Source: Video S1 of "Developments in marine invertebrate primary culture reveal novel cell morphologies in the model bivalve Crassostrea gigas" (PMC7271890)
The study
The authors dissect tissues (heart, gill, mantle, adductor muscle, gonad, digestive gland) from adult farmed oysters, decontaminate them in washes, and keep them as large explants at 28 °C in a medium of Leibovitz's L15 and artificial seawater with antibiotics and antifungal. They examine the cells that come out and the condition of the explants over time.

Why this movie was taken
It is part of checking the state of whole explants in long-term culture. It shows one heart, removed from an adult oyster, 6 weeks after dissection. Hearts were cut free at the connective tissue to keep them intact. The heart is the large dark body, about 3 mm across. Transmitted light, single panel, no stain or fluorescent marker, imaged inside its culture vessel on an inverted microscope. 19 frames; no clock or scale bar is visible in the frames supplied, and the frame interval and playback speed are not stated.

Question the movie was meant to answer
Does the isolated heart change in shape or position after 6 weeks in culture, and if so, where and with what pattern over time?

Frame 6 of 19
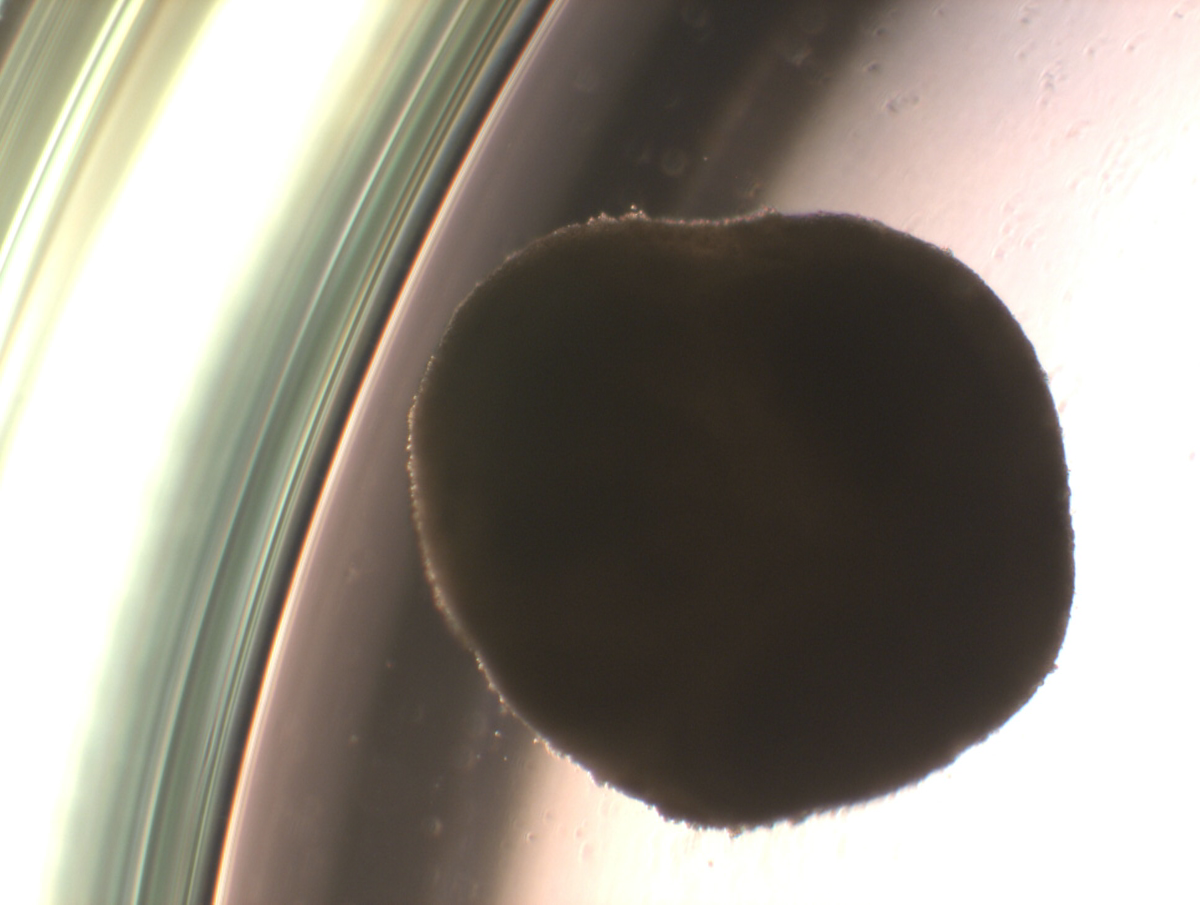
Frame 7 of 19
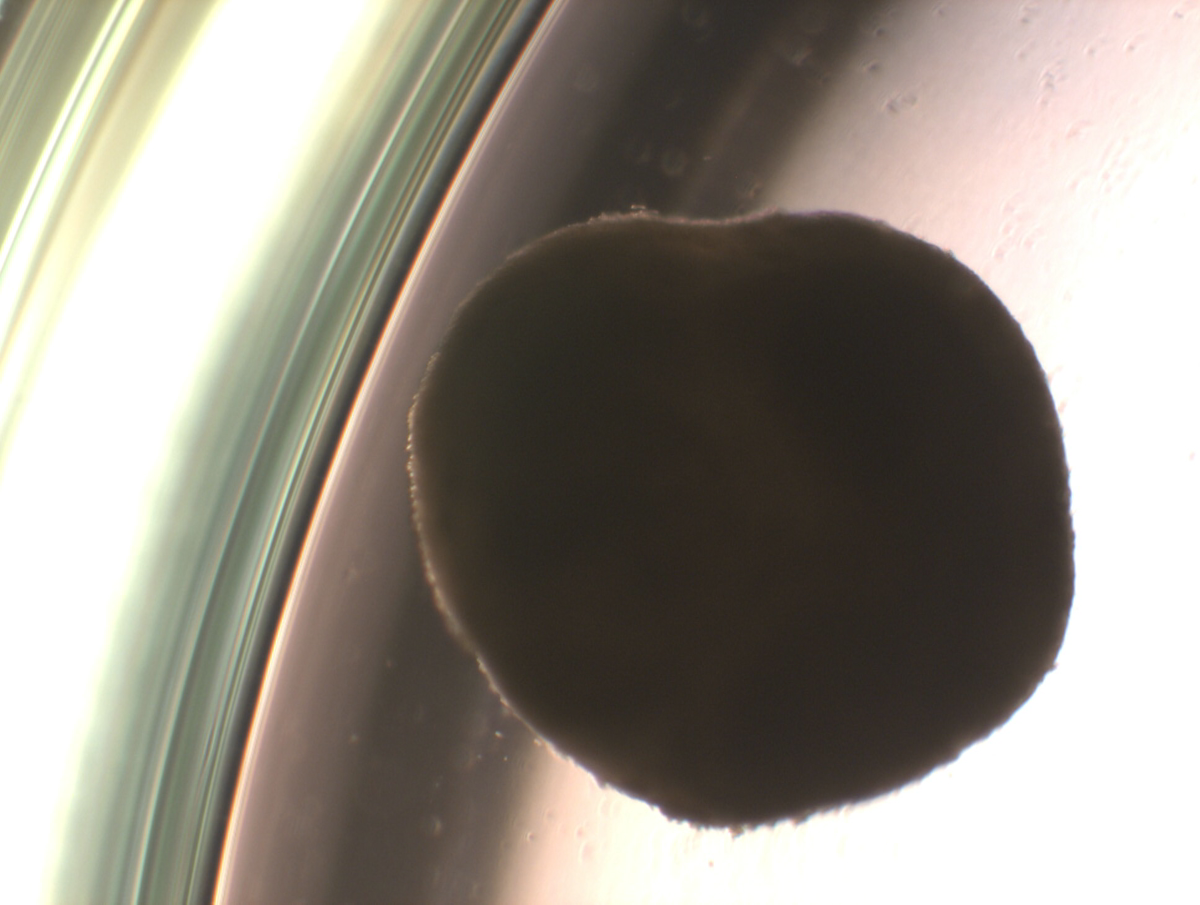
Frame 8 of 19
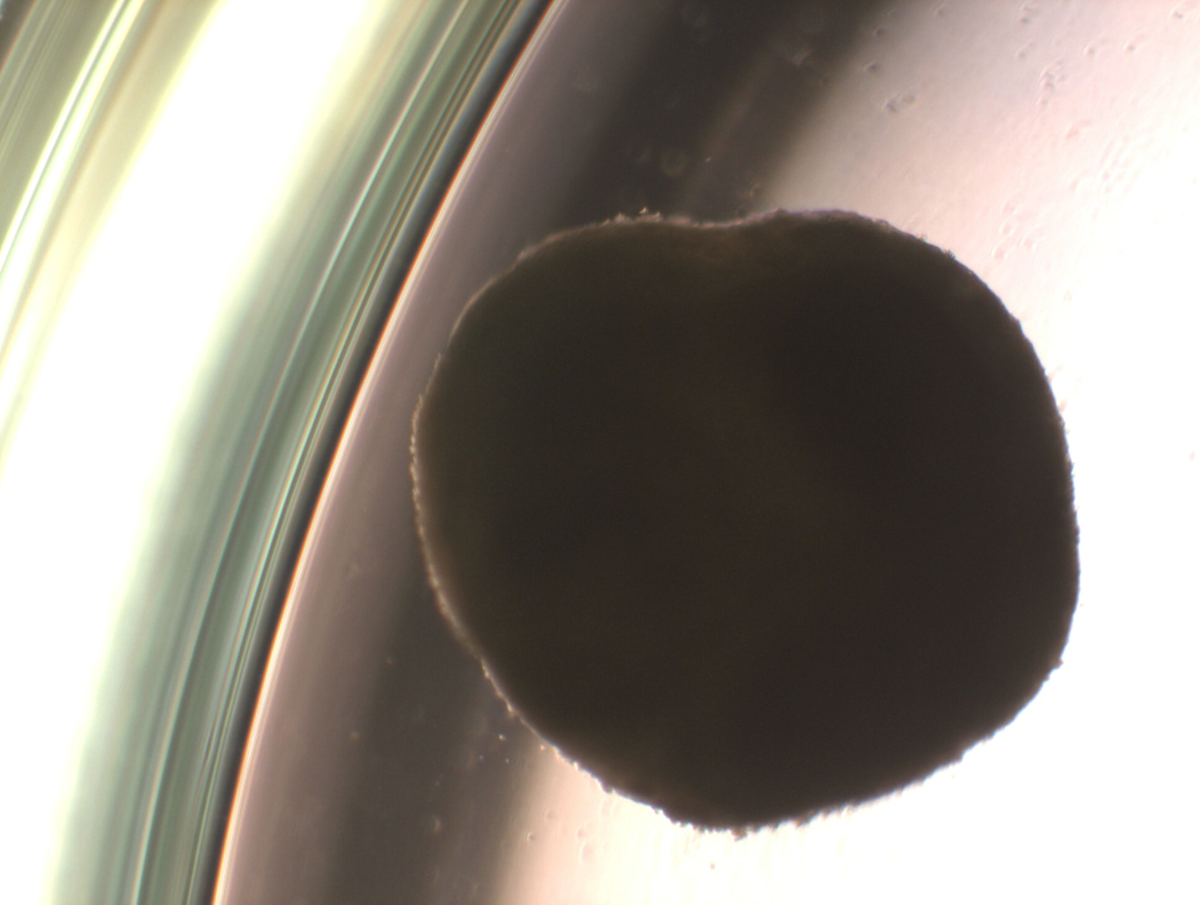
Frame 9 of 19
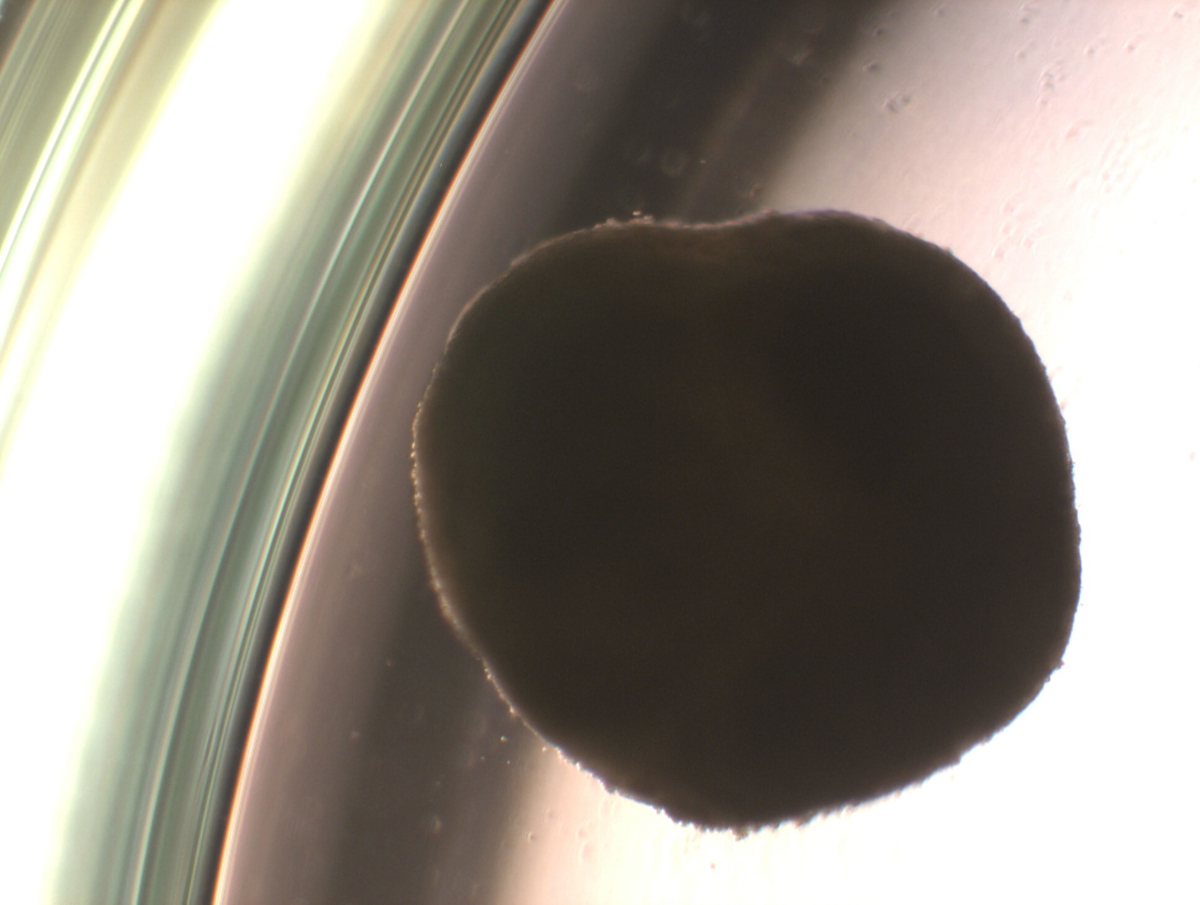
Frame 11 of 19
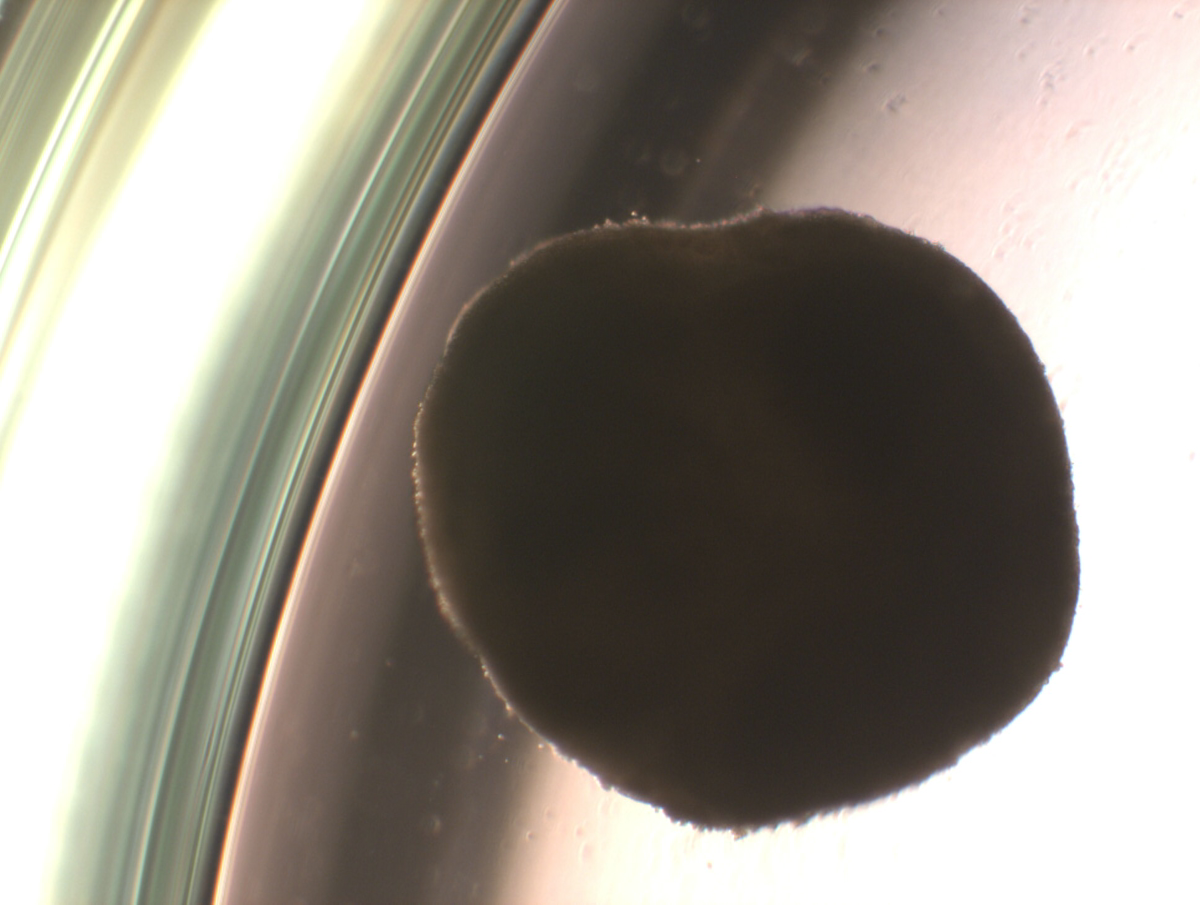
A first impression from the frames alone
The contraction has two phases: a brief sideways sweep, then a sustained pull with late shortening across the indentation. Seen: granules and crest are swept together away from the vessel wall in frames 7-8 and swing back by frame 9, while the shoulder stays drawn in through about frame 11. The crest-to-granule distance is clearly short at frames 11-13, when the flanks have begun to return. A single synchronous squeeze would not readily give this order. Inference: separate bundles, or surviving parts of different chambers, may be activated in sequence. Recoil, or tilt of the surface in depth, could produce some of it.

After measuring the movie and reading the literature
Cultured oyster heart's notched edge moves out of step
In one beat of one oyster heart kept six weeks in a dish, the notched top edge flicks sideways and springs back while the rest of the outline is still displaced, and the notch is narrowest a few frames later; why is not known.

An intact bivalve heart has auricles and a ventricle that work at different times. Does a whole heart kept in a dish squeeze as one, or unevenly? This movie offers one heart and one complete beat, plus the onset of the next and the tail of the previous one. The vessel is still.

What is seen. At frame 8 the granules and crest on the notched top edge are carried sideways by about 10-18 px. All four top landmarks then fall to 27-55% of that at frame 9, while all eight landmarks elsewhere are larger at frame 9 than at 8. The chord across the notch, from inner granule to crest, is little changed at frame 8 and 3-4% short at frames 11-13; granule-tip positions measured separately agree. The tracker recovers an imposed 4% compression. By frames 11-12 most flanks are returning, the upper left only just. One shared time course with tracking noise cannot produce the second motion pattern: it holds 22% of the variance against at most 5% in the null. The observation is therefore confirmed, for this beat.

What limits it. The second pattern halves if frame 8 is left out, and the outline away from the top is 95% a single pattern. The body displacement is already near its peak at frame 8, so this is overlap rather than one phase after another. The outer granule shows early narrowing, but mainly against its neighbouring granule rather than across the notch. I looked for a staggered onset. Blur suggested right before left, but displacement compared on the same rows did not support it and reversed in the second beat; I withdraw it.

Cause. Staged contraction of bundles or regions (about 40%) and one contraction followed by unequal passive return (about 35%) both fit. Tilt as the main cause is less likely (about 20%) because rigid and affine fits leave 2-6 px, but a curved silhouette prevents exclusion. Auricle and ventricle cannot be recognised, and there is no clock, so the first reader's inference is untested.

In print. The source paper reports rhythmic beating; the text read, Figure 1, S2-S6 and Text S1 show no analysis of its pattern. The nearest paper opened keeps flat-oyster hearts beating for nine months and counts rates. Mussel MRI already shows chamber phases in life. What remains new is small: uneven motion within one beat of one long-cultured Pacific oyster heart.

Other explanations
1) Single contraction with recoil or viscoelastic lag of soft and stiff parts, about 35%. For: most landmarks begin moving in frame 7; body pattern is 86% of peak by frame 8; the non-top outline is 95% one pattern. Against: the top overshoots left and takes about 6-8 frames to settle, though without a clock this does not exclude slow recoil.
2) Tilt or rolling in depth as main cause, about 20%. For: fitted in-plane rotation up to -0.8 deg; silhouette chords can shorten by tilt. Against: residual after rigid fit 5.8 px at frame 8 and about 2.7-2.8 px at 10-12, after affine fit 3.5 and 2.3-2.5 px, edges sharp again at 10-12. An affine fit only approximates a rolling curved silhouette, so tilt is not excluded.
3) Camera, drift, focus, tracking, dish nudge: about 5% together. Background still, controls pass; softness in frame 7 is directional blur with a streaked granule, and onset recurs 12 frames later.

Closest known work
Nearest opened: PMC13578407 (passages), Ostrea edulis whole hearts beating in culture up to nine months, with rates and histology. It says C. gigas explants of the source paper rounded and that preservation of auricle-ventricle architecture was uncertain. Same: long-cultured beating oyster heart. Left as new: landmark timing within one beat; the passages read give rates only.
PMC5155536 (passages): living Mytilus, MRI and infrared; ventricle contraction and auricle filling occur at different times, with double-peaked traces. Same: phased bivalve heartbeat. Differs: intact animal, other species, chambers identified.
PMC7271890 (source, most of the text opened): beating only.
PMC7552607 (not opened, abstract opening): regional beat dynamics in chick heart fragments.
PMC6895104 (not opened, abstract opening): strain, synchrony and propagation mapping in beating cardiomyocytes.

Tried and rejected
Onset order right-before-left: not supported by row-matched displacement, withdrawn. Only the two upper-left landmarks were still in frame 7; in frame 19 they shift about 1 px the other way. Chord reversal (crest-right flank -1.3% at frame 8, +0.7% at 12; left flank-B +3.2% then -1.2%) kept out of the claim: it follows from the top's motion and is not independent or true strain. Area change about 0.3%, too noisy to time. Landmarks i670, i700, i745, A2 dropped because templates disagreed by 1.8-6.9 px, right corner re-tracked. Smooth upper-right edge unusable, aperture problem. Granule A at frame 8 is uncertain by about 3 px among methods. Video S2 edge too noisy and slow.

